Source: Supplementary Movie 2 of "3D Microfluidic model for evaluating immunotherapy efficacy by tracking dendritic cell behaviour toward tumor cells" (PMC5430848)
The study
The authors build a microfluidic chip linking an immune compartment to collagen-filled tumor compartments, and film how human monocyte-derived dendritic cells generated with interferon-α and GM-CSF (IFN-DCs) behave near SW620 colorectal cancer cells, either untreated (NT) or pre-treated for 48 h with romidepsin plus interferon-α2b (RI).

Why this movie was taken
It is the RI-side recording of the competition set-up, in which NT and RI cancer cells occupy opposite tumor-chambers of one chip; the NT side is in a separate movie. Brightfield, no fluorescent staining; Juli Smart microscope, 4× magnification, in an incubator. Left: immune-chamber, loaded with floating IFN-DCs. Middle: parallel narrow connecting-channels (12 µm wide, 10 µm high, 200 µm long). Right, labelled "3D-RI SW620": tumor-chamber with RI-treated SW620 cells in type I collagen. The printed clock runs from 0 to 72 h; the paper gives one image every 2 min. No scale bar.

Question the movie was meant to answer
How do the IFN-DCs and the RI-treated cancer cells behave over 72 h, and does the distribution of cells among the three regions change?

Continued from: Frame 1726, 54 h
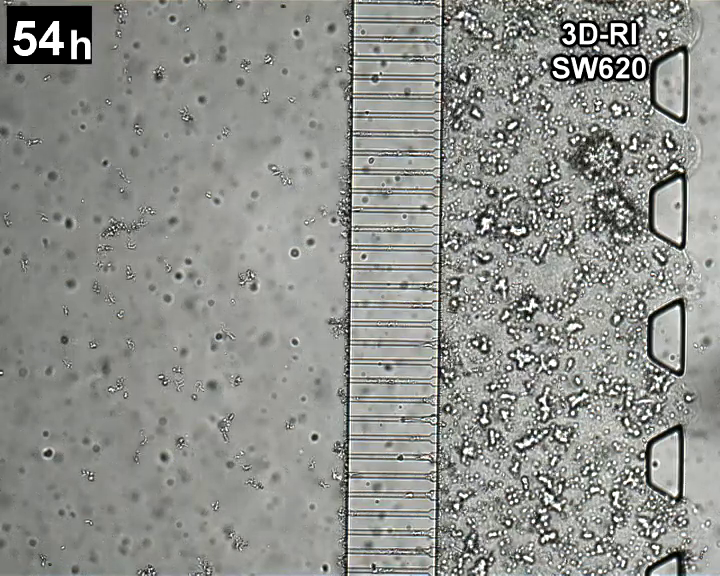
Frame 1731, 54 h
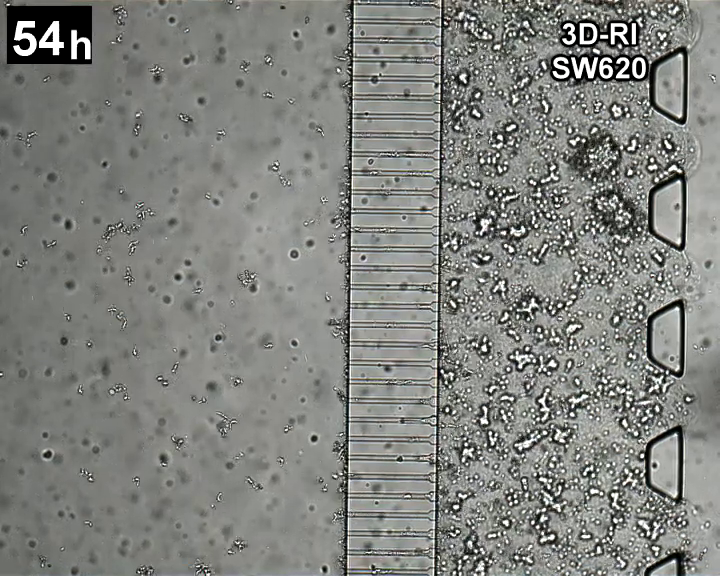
The IFN-DCs remain the more mobile population, while the SW620 groups barely change over this short interval. In the immune-chamber, the small rosette in mid-chamber keeps its place. The strand-like group below it spreads into a more open, branched shape, and a nearby loose gathering thins to a few separate, bent cells. The largest remaining group also shifts its edge cells while its core persists. Local adhesion and crawling therefore continue, with no shared drift toward the tumor and no clear rise in channel occupancy.

In the gel, the lobed SW620 cluster midway down becomes slightly more branched, probably as contacts between its members shift. Neighbouring chains and both large granular clumps hold their form, so no rapid killing or collapse is evident. One small, elongated body appears beyond the posts on the far side. It could be a migrating DC or drifting material, and a single appearance cannot show that it crossed the gel.

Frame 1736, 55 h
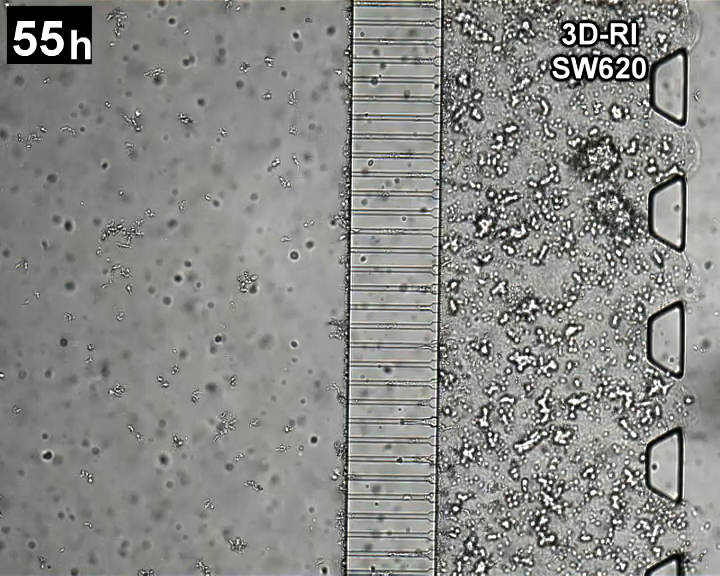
The IFN-DCs keep trading partners in the immune-chamber, with no net move toward the tumor. The strand-like group draws into a denser patch, and a looser gathering forms just below it. A short file of cells further down breaks up, and a pair nearer the channels separates. The mid-chamber rosette and the large lower cluster hold their places while their edge cells shift. Reversible adhesion and self-driven crawling still explain this best. The wall layer and channel occupancy show no clear change.

The small body seen beyond the posts cannot be followed through this interval. A similar one turns up at a different place near the edge of the view, so it has no established heading and could be a roaming DC or drifting material. Such bodies were also present beyond the posts at 26 and 36 h, so they are not a late event.

The SW620 groups keep their form. The small clump nearer the channels dims late, along with other bright groups, so slight refocusing is likelier than sudden fragmentation.

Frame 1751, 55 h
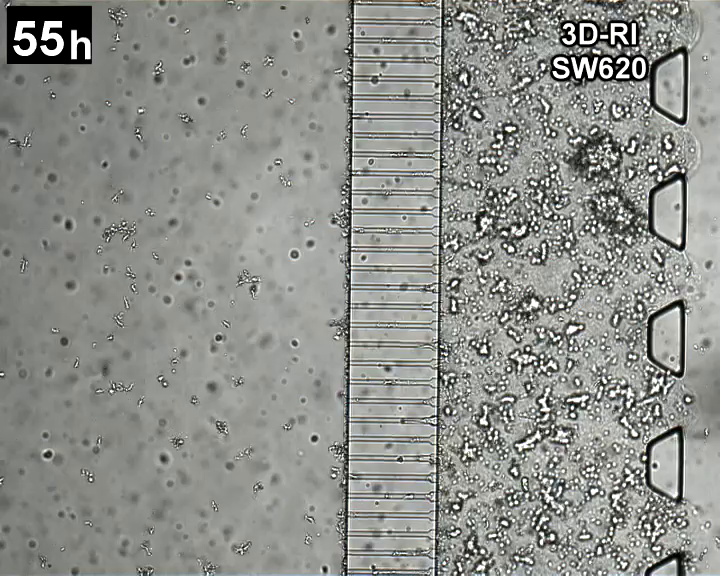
The remaining IFN-DCs keep reorganizing while the SW620 compartment stays nearly still. In the immune-chamber, the branched patch in mid-chamber pulls in its arms and becomes denser. The looser gathering just below it instead spreads into a broken string of single cells and pairs. The rosette, which had mostly held its shape, opens and extends short arms, and the large lower cluster ends smaller and more compact, probably after shedding edge cells. A small group nearby stretches into a strand. Such opposite outcomes again fit reversible adhesion between crawling cells, with no shared heading toward the tumor. The wall layer persists and channel occupancy does not clearly rise.

The SW620 chains and the lobed cluster keep their places and contacts. Both large granular clumps keep their broad margins, and small brightness changes there are within focus variation. Any DC attack or cancer-cell fragmentation is therefore too slow or subtle to resolve over this interval.

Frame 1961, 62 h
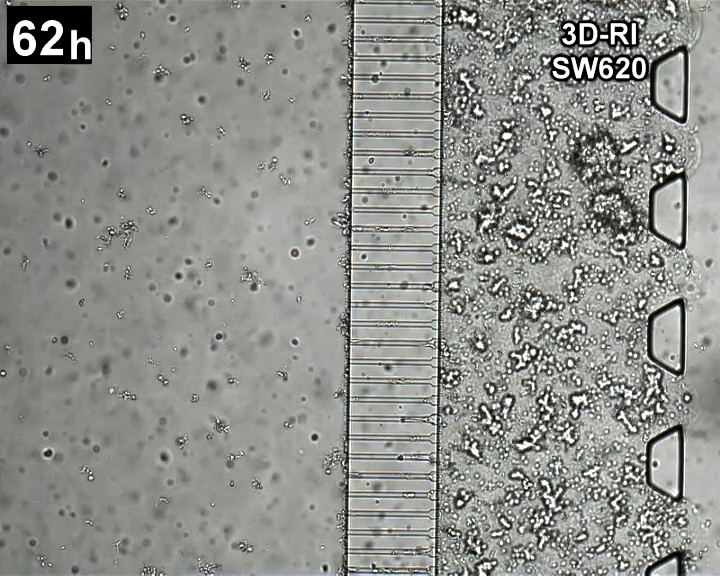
The RI-treated SW620 cells are still building cohesive groups, so the near-stillness of the last few hours was slow remodelling, not an end point. Over seven hours, neighbouring bright bodies join into thicker branches and chains, while some older contacts loosen. The group beside the far-side posts becomes a branched strand by about 59 h and keeps that form. Cell-cell adhesion and traction on collagen probably drive this, with division possible but unresolved.

The two largest clumps change differently: they keep wide, dark granular margins while their bright cores look finer and more broken. Gradual fragmentation, or DCs working into them, would fit. A small granular patch also persists just past some mid-level exits from about 58 h, possibly emerged DCs that have gathered there.

In the sparse immune-chamber, the mid-chamber IFN-DC patch stretches into a long string by 58 h, then regathers by 61-62 h, so its adhesion remains reversible. Cells still line the wall, with a small heap low down. About two thirds of the passages still hold bodies, but most of these no longer shift, and only occasional cells still cross. Delivery of new DCs to the tumor has therefore nearly stopped.

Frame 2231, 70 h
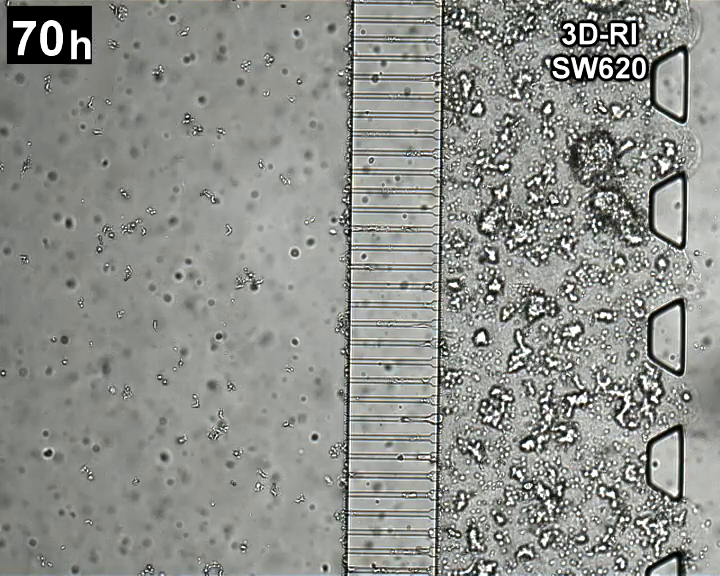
The RI-treated SW620 cells are compacting into discrete islands, leaving more open gel dotted with small single bodies. Midway down the gel, a broad group contracts from about 66 h into a slim, bright chain, while a neighbouring branched group rounds into a cluster by 70 h. Beside the far-side posts, cells join into a thick, curved branch. Cell-cell adhesion and contraction probably drive this, so part of the population still appears viable.

From about 65 h the two largest clumps also draw in, their diffuse margins becoming a darker rim around a brighter core. That weakens my reading of steady fragmentation. Nearer the channels, however, a compact bright group spreads by 66 h into a granular patch that meets its neighbour, through arriving DCs, loosening contacts or cell breakdown.

In the sparse immune-chamber, the mid-chamber IFN-DCs string out by 63 h, then split into small groups, while a group closer to the channels holds together. The remaining DCs are still motile, but neither wall accumulation nor channel occupancy visibly rises.

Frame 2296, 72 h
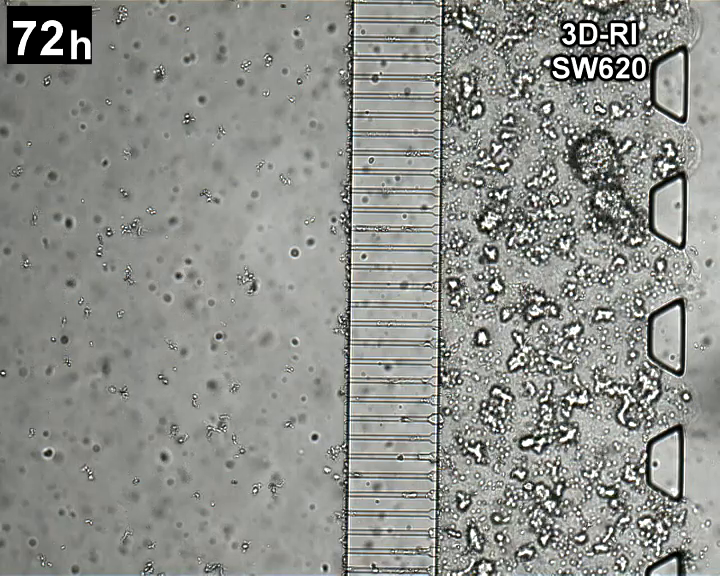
The remaining IFN-DCs are still crawling and regrouping at the end of the recording, while the RI-treated SW620 islands remodel slowly. In the sparse immune-chamber, the group closer to the channels pulls in its arms and compacts, a lower one opens into a loose ring, and the mid-chamber groups largely hold. Reversible adhesion therefore persists, with no final rush into the channels, whose remaining bodies hardly move.

Midway down the gel, the slim SW620 chain shortens its stalk as its base broadens, probably through contraction and shifting contacts. The curved branch beside the far-side posts stays joined, so some cancer cells probably remain viable and cohesive. The two largest clumps keep dark rims, and the granular patch nearer the channels stays spread, without abrupt breakdown.

Over 72 h, the immune-chamber lost cells, and some DCs could be followed through the passages and out into the collagen, so infiltration of the RI tumor is established. How many of the small bodies now in the gel are DCs rather than debris is not, and this movie shows neither killing nor preference over NT cells.

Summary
IFN-DCs reach the tumor by crawling through narrow channels, probably guided by soluble cues from romidepsin/interferon-treated SW620 cells. At 0 h the two populations are separate: compact DCs in the immune-chamber and mostly round, single cancer cells in collagen. DCs enter several channels by 2 h, and the first crosses 200 µm in about an hour and a half and emerges into collagen. Infiltration continues cell by cell, with hesitation and some returns. Channel occupancy climbs until nearly every passage holds cells at about 26 h. DCs also heap against the entrances, most strongly around 21-28 h, so arrival there temporarily outpaces passage or return. From about 28 h the immune-chamber thins and stays sparse, and by 31 h DC-like bodies crowd the exits; the zone of movement then widens inward. Later, cells left in the channels stall and traffic almost stops by 62 h. Meanwhile SW620 cells join into chains and then compact islands by 70-72 h, probably through adhesion and collagen traction, with possible division. The remaining DCs still regroup at 72 h.

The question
The movie largely answers this. Distribution clearly changes: the immune-chamber loses DCs (compare 28 with 36, 54 and 72 h), channels fill and then fall quiet, and DCs can be followed out of exits at 2 h and 9-10 h. DCs crawl, cluster and queue at the entrances; most SW620 cells keep their places early, then assemble into islands. How many DCs arrive is not measured, since small bodies could also be cancer-cell debris, and some DCs may have gone to the NT side or died. The companion NT recording shows brief single crossings, mostly before 12 h, then nearly empty channels, while DCs thin out of its immune-chamber from about 4 h. Together the two movies favour the RI side, but they are one chip. Neither engulfment nor killing is shown here.

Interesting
First, DC clusters and entrance heaps persist while changing members (16-28 h). They may be adhesion hubs that delay or coordinate entry. The turnover is fairly certain, its function a guess. Track sparsely labelled DCs while blocking LFA-1/ICAM-1 or chemokine receptors, and repeat with an empty collagen chamber.

Second, many DCs stop inside the channels after about 28 h instead of crossing. The stalling is clear; a fading gradient, crowded exits, adhesion or death could each cause it. Add a viability dye and renew the treated cells at 30 h to see whether traffic resumes.

Third, RI-treated SW620 cells build cohesive islands, and the largest clumps end with dark rims around bright cores. NT cells do the same, earlier and into larger islands, with few DCs arriving. So neither feature marks DC attack; treatment may instead slow assembly, in keeping with the growth inhibition seen in SW620 cells when interferon-α was added to such drugs (PMC5041985). Viability and division are only probable. Test with a nuclear reporter, a death dye, E-cadherin blockade, and RI cells without DCs.

